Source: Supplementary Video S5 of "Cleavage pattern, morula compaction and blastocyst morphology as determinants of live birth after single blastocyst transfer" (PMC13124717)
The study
The authors re-examined time-lapse recordings of human embryos from IVF or ICSI at one Swedish clinic. They scored the first two mitotic divisions, how cells join at the morula stage (compaction, when cell boundaries visually disappear) and blastocyst quality, and compared these with clinical outcomes after single embryo transfer.

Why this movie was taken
It is an example of one of the developmental patterns scored in the study. A single embryo is filmed in an EmbryoScope or EmbryoScope+ incubator (37°C, 6% CO2, 5% O2). Images are greyscale transmitted light, with no stain or fluorescent marker. One panel; the frame is labelled Well 7. The printed clock runs from 0.1 h to 138.1 h; its zero point is not stated. The paper gives 15 min between images, but about 413 distinct frames suggest about 20 min here. No scale bar. Patient details and outcome for this embryo are not given.

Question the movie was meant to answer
How do the cells of this embryo behave during culture, and which pattern of compaction does it show?

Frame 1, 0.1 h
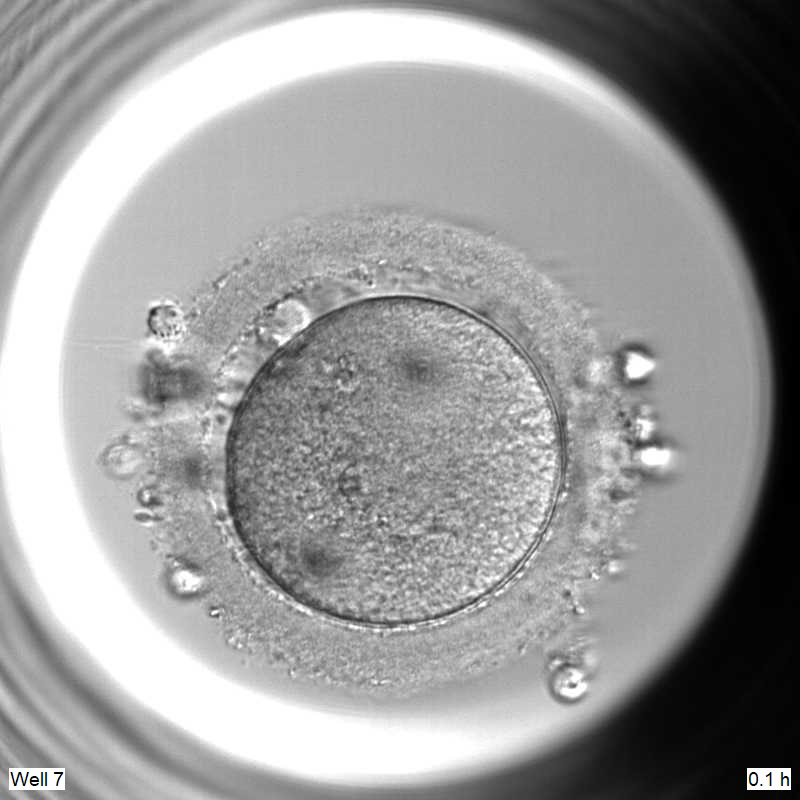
The system is a human egg at the start of development, a single large cell that carries the maternal mRNA, proteins and mitochondria needed for its first divisions. Around it lies the zona pellucida, a thick glycoprotein shell that will hold the daughter cells together, and a few leftover cumulus cells still cling to its outer face. In human embryos generally, sperm entry triggers completion of meiosis II and release of a second polar body. Two pronuclei then form, and cleavage splits the cytoplasm without growth. The embryo's own genome takes over mainly around the four- to eight-cell stage. E-cadherin adhesion and actomyosin tension later compact the cells into a morula, before an outer epithelium pumps fluid to form a blastocyst. This recording asks how these cells divide, and whether all of them join at compaction.

For now the egg is undivided, with a smooth, round cortex and evenly granular cytoplasm. A rounded body in the perivitelline space at one side is probably a polar body, with smaller debris or fragments beside it. I see no convincing pronuclei; the small ring-like structures in the cytoplasm are more likely vacuoles or inclusions. The cell is therefore probably shortly after insemination or injection, but this frame alone cannot prove fertilisation.

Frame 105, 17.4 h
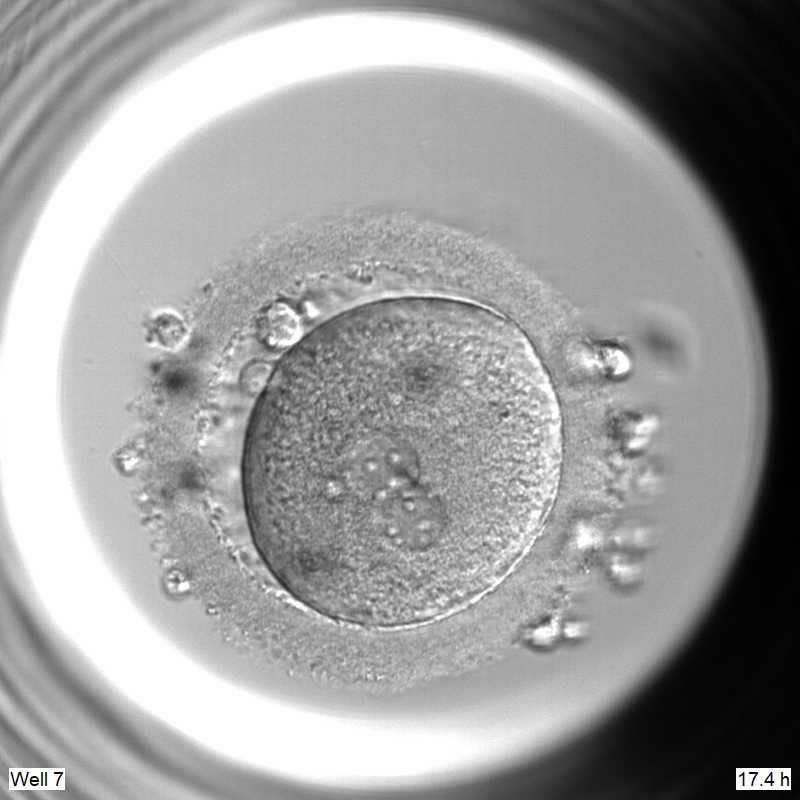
The egg has become a zygote: two pronuclei, each enclosing one set of chromosomes, now lie side by side near the cell centre, which settles the doubt about fertilisation left by the first frame. The second smooth body that appears in the perivitelline space between 2.7 and 6.0 h, beside the one already there, is probably the second polar body, shed as meiosis II finished. The cell also draws in slightly, widening the space around these bodies.

The paired pronuclei are clear by 14.7 h but not convincing at 11.4 h, so they grew or came into focus in between. In human zygotes generally, microtubules from the sperm centrosome and dynein bring them together while DNA replicates. The small round spots inside them are nucleolar precursor bodies; several sit near the shared border, others remain scattered, so any polarisation looks incomplete. No cleavage furrow has formed, and the intact pronuclei place the zygote still before mitosis.

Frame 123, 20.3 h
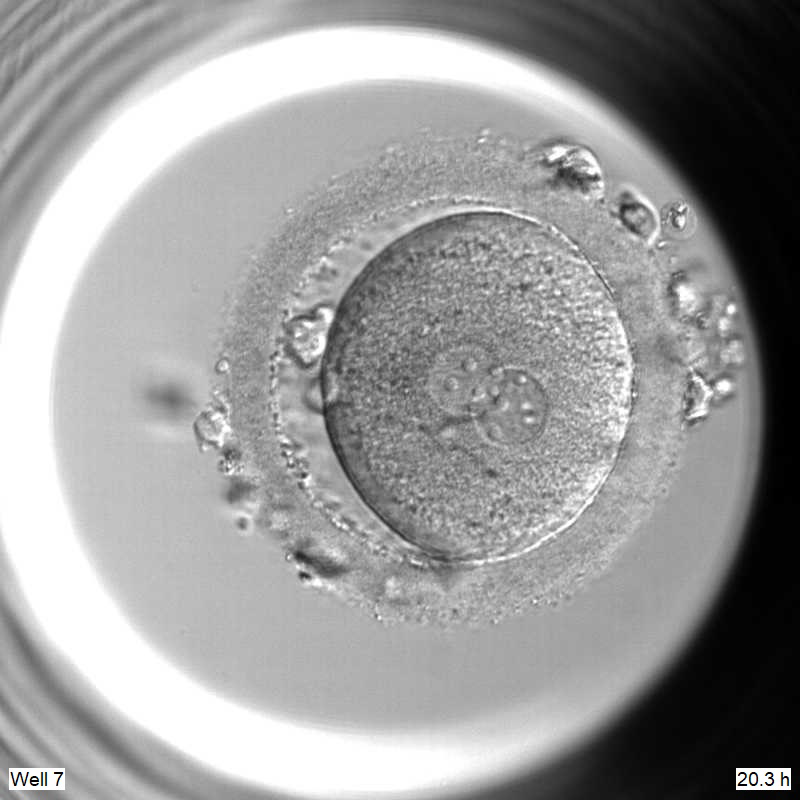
The zygote stays in its pronuclear stage, probably replicating or having finished replicating its DNA, before the two parental genomes enter the first mitosis. Both pronuclei remain pressed together near the cell centre. Their envelopes look more sharply outlined, especially the one farther from the polar bodies, and there is still no sign of envelope breakdown or a furrow.

The nucleolar precursor bodies shift within the pronuclei. The pronucleus nearer the polar bodies now shows only a few conspicuous ones, while its partner holds several that remain scattered. Precursor bodies can move and fuse in human zygotes, but a changed focal plane could also hide some, so I cannot call this fusion or completed polarisation.

The pronuclear pair and the polar bodies turn by about the same amount, together with the attached cumulus cells. This is mainly the whole embryo rolling in its well, rather than the cytoskeleton rotating the pronuclei inside the cell.

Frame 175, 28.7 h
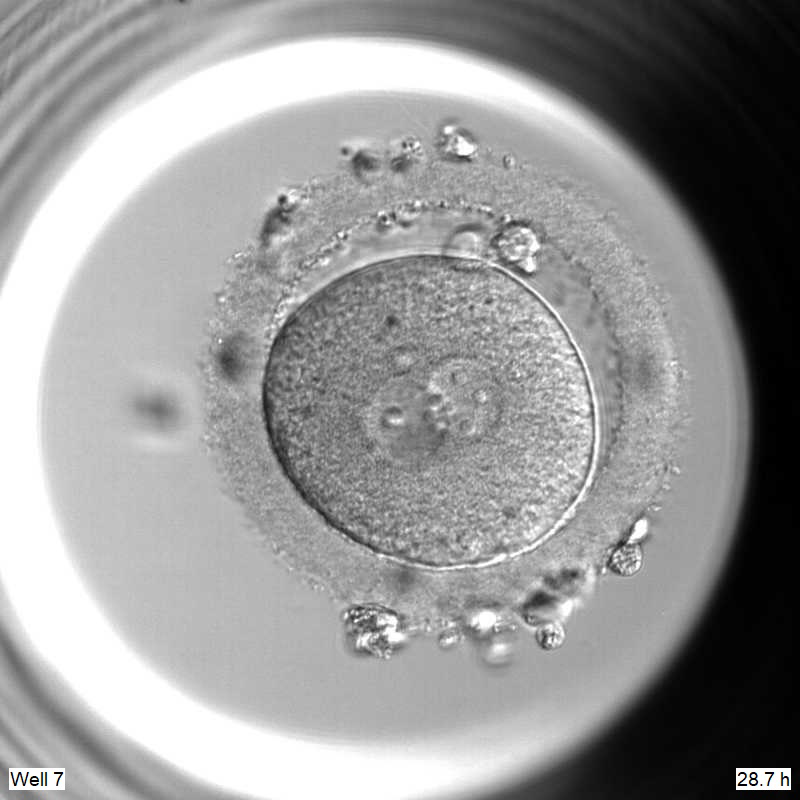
The zygote is still in its long pronuclear phase, with DNA replication probably finished or nearly so and entry into the first mitosis still ahead. The two pronuclei remain pressed together near the cell centre, with no envelope breakdown and no furrow. They have now persisted for at least 14 h. Human zygotes generally lose them after roughly this long, so breakdown is probably near.

In the pronucleus nearer the polar bodies, several nucleolar precursor bodies now lie along the shared border. In human zygotes, these bodies gather there with chromatin, near the centrosomes, which is thought to help unite the parental chromosomes on the first spindle. Polarisation is still incomplete, since one conspicuous body in the partner stays away from the border. This pronucleus showed few bodies at 20.3 h, so focus probably hid some, which argues against fusion.

Polar bodies, cumulus remnants and pronuclei turn together, partly reversing before 27.1 h, so most of the movement is again whole-embryo rolling.

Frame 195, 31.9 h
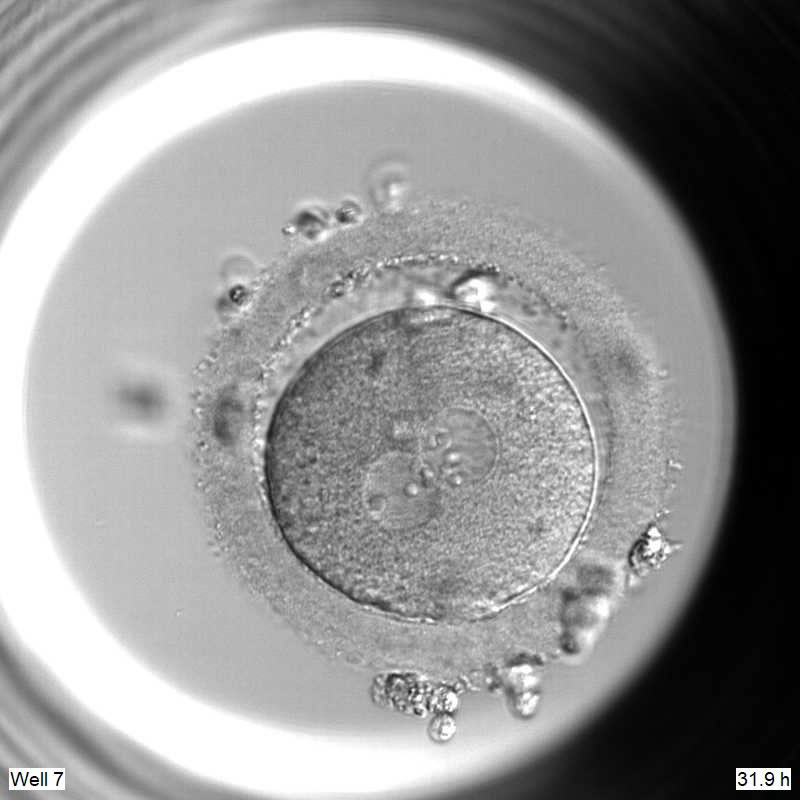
The zygote still has not entered its first mitosis. Both pronuclei keep a smooth, sharply outlined envelope and stay pressed together near the cell centre, with no furrow. The pair has now lasted at least 17 h, so my expectation of imminent breakdown was premature. If the clock starts near insemination, as the timing of the probable second polar body suggests, this zygote is slow, since human pronuclei usually break down within about a day. Delayed replication or late activation of CDK1 could explain that, but neither is visible here.

In the pronucleus nearer the polar bodies, nucleolar precursor bodies look spread at 30.3 h but sit mostly on the side facing its partner from 30.9 h. The partner has one near the junction and one still far away, so polarisation remains incomplete. Pronuclei and polar bodies again turn together by a similar angle. Tilting during this roll probably explains why the pronuclei now overlap less, rather than active separation.

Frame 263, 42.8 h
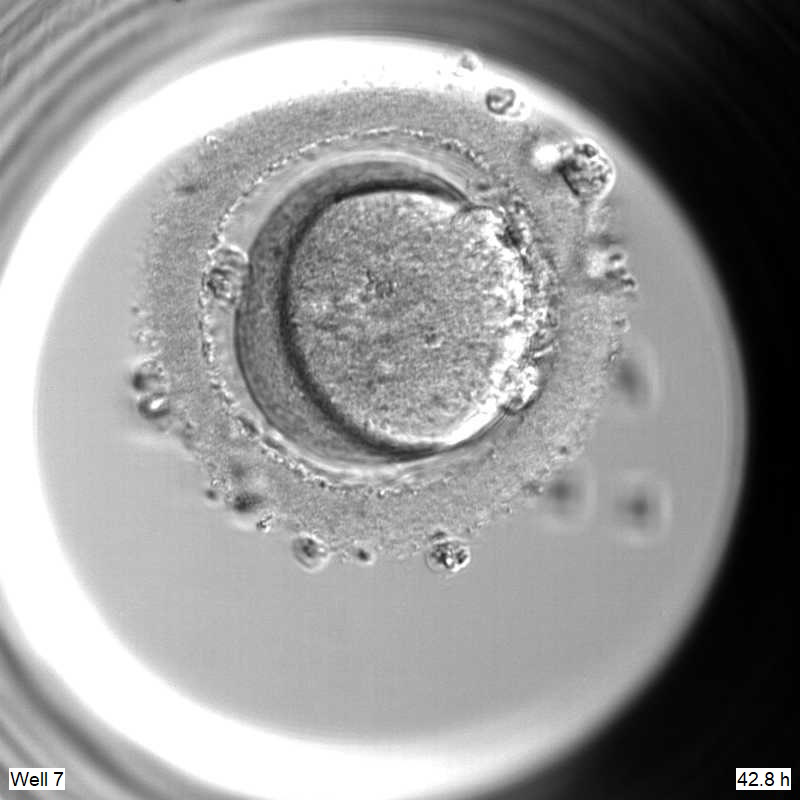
The zygote has completed its first mitosis and is now a two-cell embryo. Both pronuclei are still sharp at 32.5 h and gone at 32.9 h, and because cleavage follows, this is probably envelope breakdown rather than loss of focus. The cell then stays round and smooth through 35.4 h, probably while the parental chromosomes align on the spindle. By 35.7 h it has split into two large blastomeres. In human embryos generally, an actomyosin ring at the cortex drives this cut. The step from breakdown to cleavage takes about 3 h, near normal. If the clock starts near insemination, however, cleavage comes about eight hours later than the usual 27 h (PMC4074839), so the delay lies before mitosis.

The small cytoplasmic fragments appear just after the cut rather than with it. The cortex on one side throws out fine spikes at 36.1 h, and a cluster of fragments lies there from 36.4 h. They probably pinched off this unstable cortex, taking some cytoplasm with them. The cluster persists to 42.8 h.

Neither blastomere divides again. Their growing overlap probably reflects the embryo rolling, not compaction, since the boundary between them stays sharp. I cannot identify nuclei confidently.

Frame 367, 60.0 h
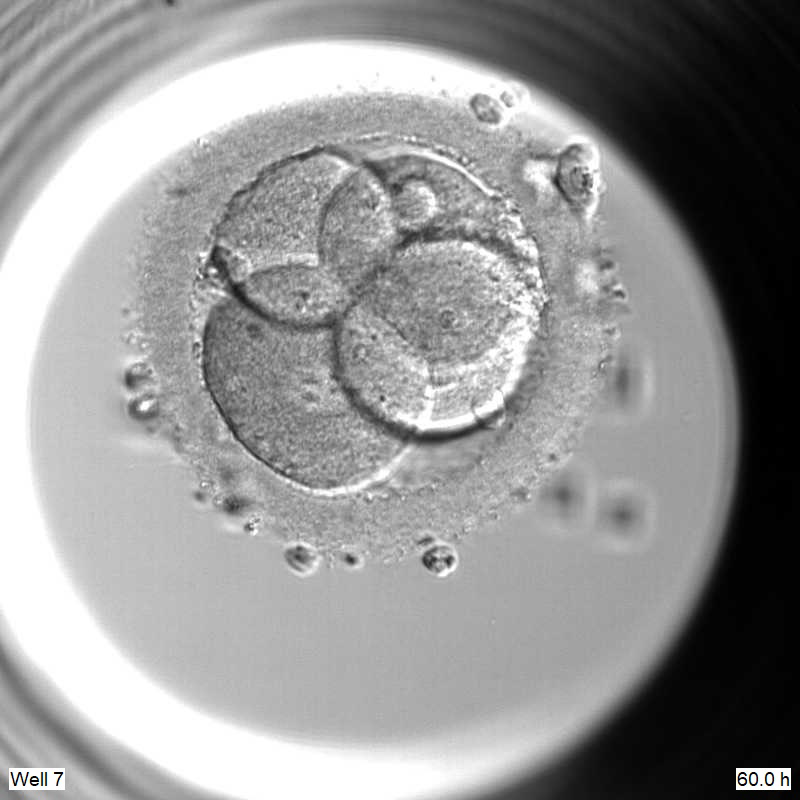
The embryo has gone through its second round of mitosis and now has four large blastomeres. It is still two-celled at 47.6 h, has three cells at 47.9 h and four by 49.3 h. The two sisters therefore divided out of step, but only by about 1.4 h. Since the first cut came by 35.7 h, their cell cycles took roughly 12 and 13.5 h, within the human range (mean 10.4 ± 4.5 h in PMC4074839), and their gap is no wider than usual. The delay therefore seems to have arisen mainly in the zygote.

From 49.3 to 60.0 h no blastomere divides. In human embryos generally, this stage overlaps with activation of the embryonic genome, but nothing here reports transcription. The cells overlap like stacked spheres while each keeps its own sharp outline, so they have not compacted. The fragment cluster is less conspicuous; the new cells may hide it, or some fragments may have been reabsorbed. The small round body near one blastomere is probably a fragment or vacuole.

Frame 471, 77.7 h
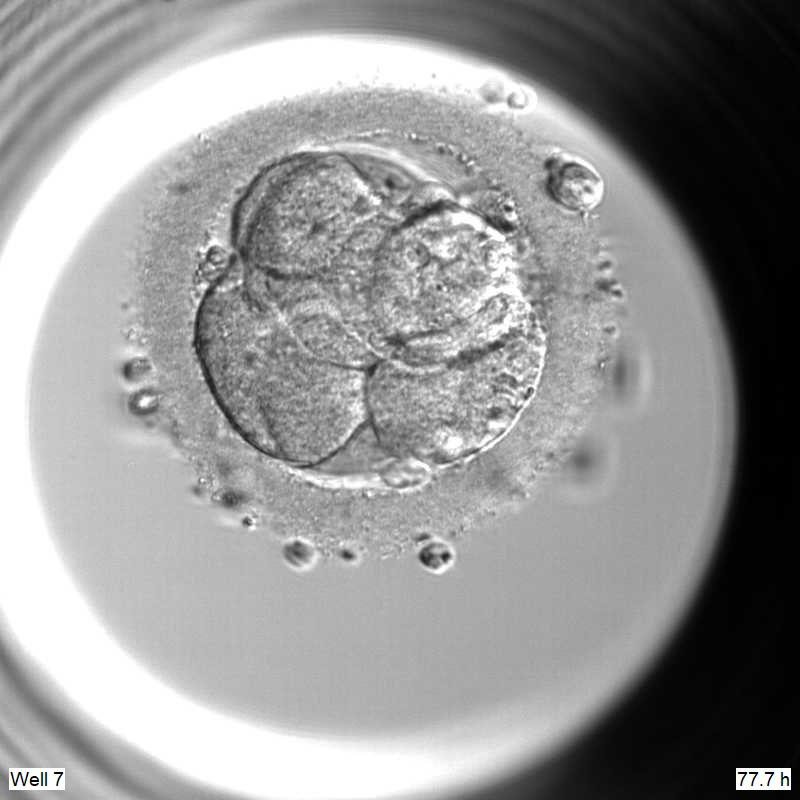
The embryo goes through its third round of cleavage, dividing the same cytoplasm into roughly eight smaller blastomeres. The blastomere farthest from the large cumulus remnant splits first, by 64.0 h. A neighbour has split by 66.6 h, and a further new cell rises at the opposite side by 70.0 h. The cells therefore divide out of step over about six hours. The four-cell stage lasted about 15 h before the first split, within the broad human range (12 ± 6 h in PMC4074839), so the embryo still carries the delay from the zygote. Overlap prevents an exact count.

From 72.0 to 77.7 h I see no clear further division, but neighbours begin to flatten against each other, and some contacts become straighter. This probably marks early adhesion through E-cadherin, with cortical tension falling at the contacts, though closer packing could look similar. The blastomeres still bulge outward and most boundaries remain readable, so compaction is not established. Small fragments remain at the periphery, outside the blastomeres.

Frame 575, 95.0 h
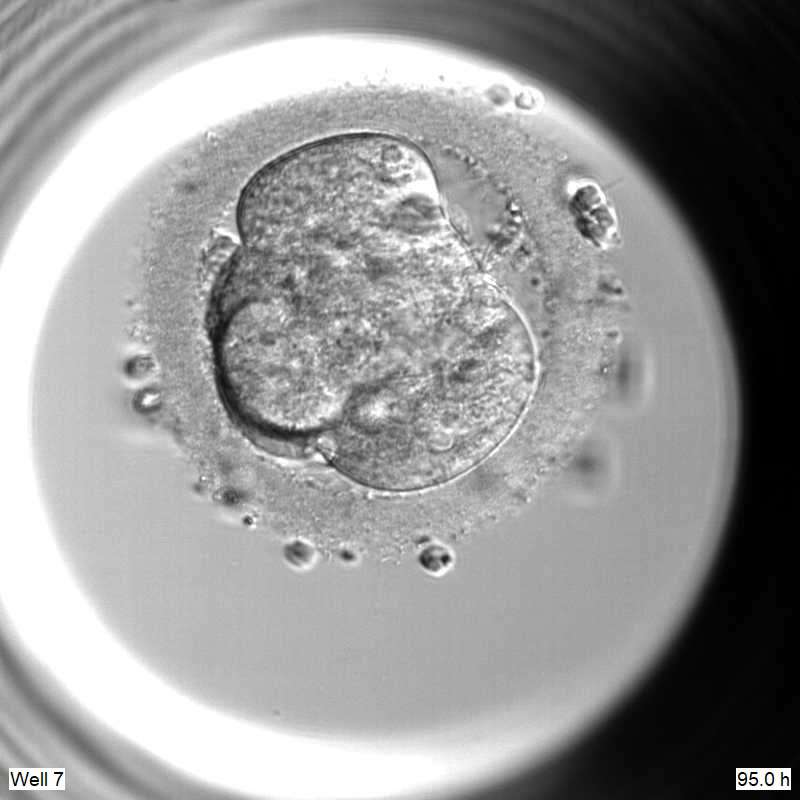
The embryo begins compacting, loosens, then compacts again. Between 80.7 and 86.3 h, the large blastomeres opposite the big cumulus remnant flatten together and their shared boundary fades, while a neighbour on the remnant side stays round and outlined. This supports the earlier reading of the flattened contacts as early adhesion. Compaction is therefore patchy, starting without a clear fourth round of cleavage. In human embryos, actomyosin tension at the free surface drives it, with E-cadherin coupling the cells.

The contacts come apart abruptly. Boundaries return at 86.7 h, and by 87.4 h the blastomeres have rounded up and slid apart. At 87.7 h one rounded cell shows a cleft and soon looks like two, and by 90.7 h several smaller cells are outlined, including an oval cell at the edge. Mitotic rounding in a fourth round of cleavage probably loosened the contacts, but overlap prevents a count, and weak adhesion could also explain it. Such loosening is common: about 60% of human morulae in one series decompacted at least once (PMC9883889).

From 92.0 to 94.0 h the cells join again quickly, most boundaries fade and the oval cell's outline is lost within a broad lobe. At 95.0 h the mass remains lobed, with one rounded cell still outlined, so compaction looks incomplete. Small bodies outside it are probably fragments; no excluded whole cell is certain.

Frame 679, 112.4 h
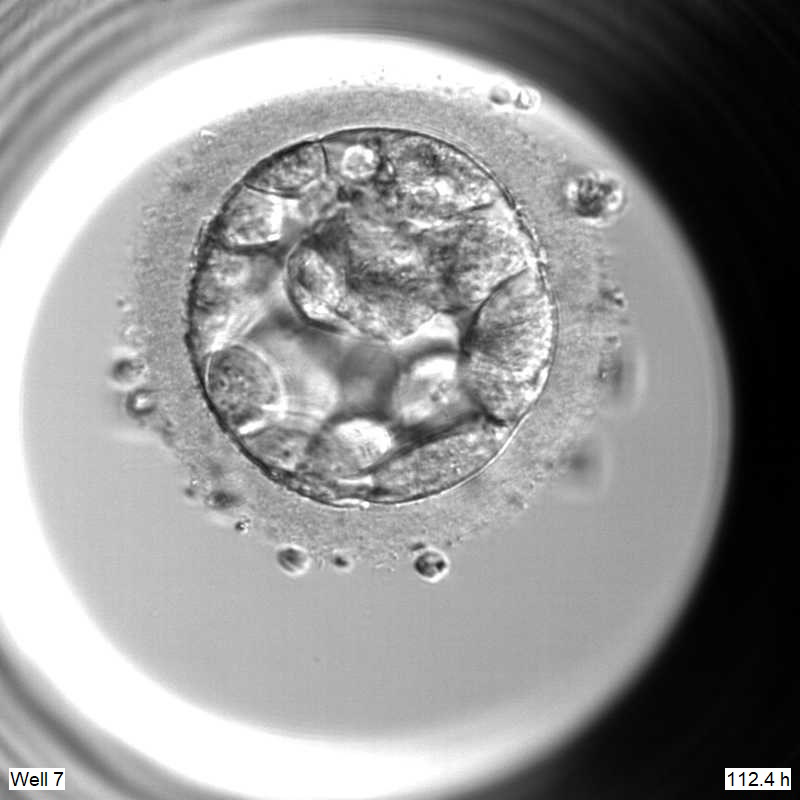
The embryo compacts further, but parts of it stay outside before rejoining as it becomes a blastocyst. By 98.0 h the main mass is smooth, while the broad lobe at one pole has regained a sharp border. From 98.7 to 100.7 h cells on one flank also stand outside it, the main mass showing a rounded edge behind them. Both had nearly merged at 95.0 h, so they were probably let go again, perhaps through weak adhesion or damage. The polar lobe fills with vacuole-like bodies; a clear bulge beside it is gone by 102.4 h and was probably a bleb.

Fluid clefts open between the compacted cells from about 102.4 h and are largest near 103.7 h. In mammalian embryos, Na⁺/K⁺-ATPase in the outer epithelium drives water inward while tight junctions seal it. At 104.0 h the flank cells bulge out, and by 105.0 h the clefts have mostly closed, so loosened contacts probably let the fluid leak, though contraction could also expel it.

From 106.7 h the flank cells flatten back and become a large wedge-shaped cell in the wall. The vacuolated lobe is drawn into the smooth outline by 109.4 h, its vacuoles just beneath the surface, so both probably rejoined. Spaces reopen from 107.7 h and merge into one cavity by 112.4 h. The embryo now fills the zona, with large outer cells, probably trophectoderm, around a clump that is probably inner cell mass.

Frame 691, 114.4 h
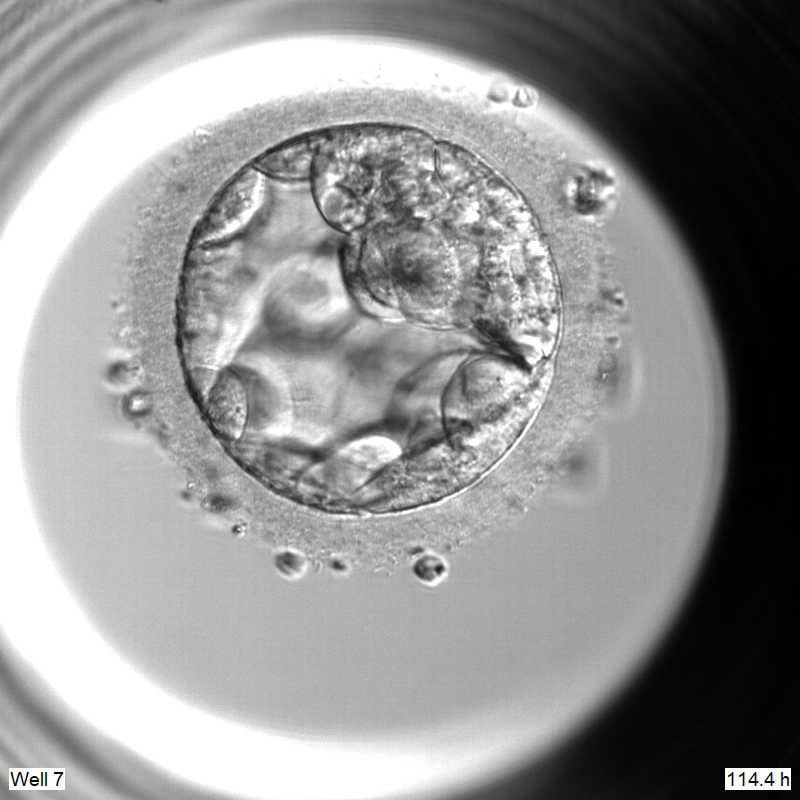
The blastocyst is expanding. Its outer cells are probably still pumping ions and drawing in water faster than fluid leaks out, so the junctions seem to hold now, unlike when the first clefts closed near 105 h. Over two hours the embryo widens by about 4–5%, roughly 14% in volume if it is near-spherical, and presses the zona slightly thinner. The cavity enlarges steadily with no collapse.

As the fluid spreads, the probable inner cell mass shifts from near the middle to one side of the wall, toward the large cumulus remnant, and its cavity face becomes clearer. Some wall cells stretch thinner, as trophectoderm does under pressure, but others still bulge inward. The large wedge-shaped cell beside the clump gives way by 113.4 h to a smaller domed profile; division or flattening could explain this.

A cell containing round, vacuole-like bodies now bulges into the cavity beside the clump. Vacuoles stay in this part of the wall from frame to frame since the vacuolated lobe was drawn in, so it is probably that lobe, now inside the blastocyst's outline. A focus shift near 113.4 h leaves its exact identity open.

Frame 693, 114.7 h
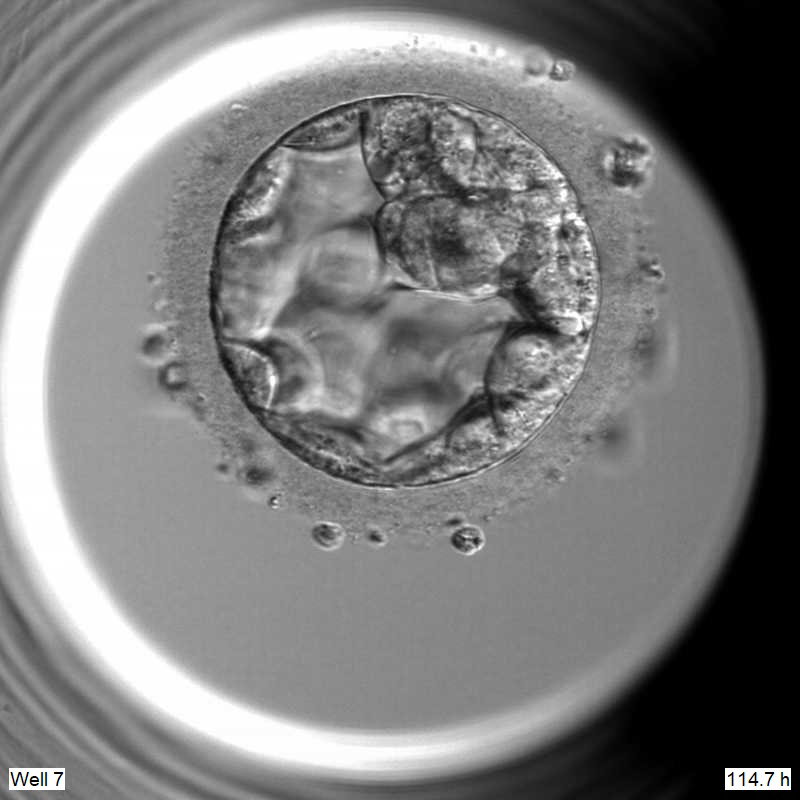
The blastocyst holds its size and cavity over these 20 minutes. Its width changes by about 1%, too little to call growth, and nothing collapses, so the outer epithelium is still sealed well enough to keep its fluid. At the earlier pace of expansion, little change would be expected in so short a time.

The probable inner cell mass stays against the same side of the wall, but a cleft and several cell borders now show within it. The well moves together with the embryo and the focal plane has changed, so these borders were probably there already and do not show that the cells are separating. They do suggest that the clump still consists of a few large cells. The vacuole-like bodies beside it are less clear, probably also a focus effect, but a coarsely granular cell still lies between the clump and the wall where they were. The vacuolated lobe has therefore probably stayed in the embryo rather than been expelled.

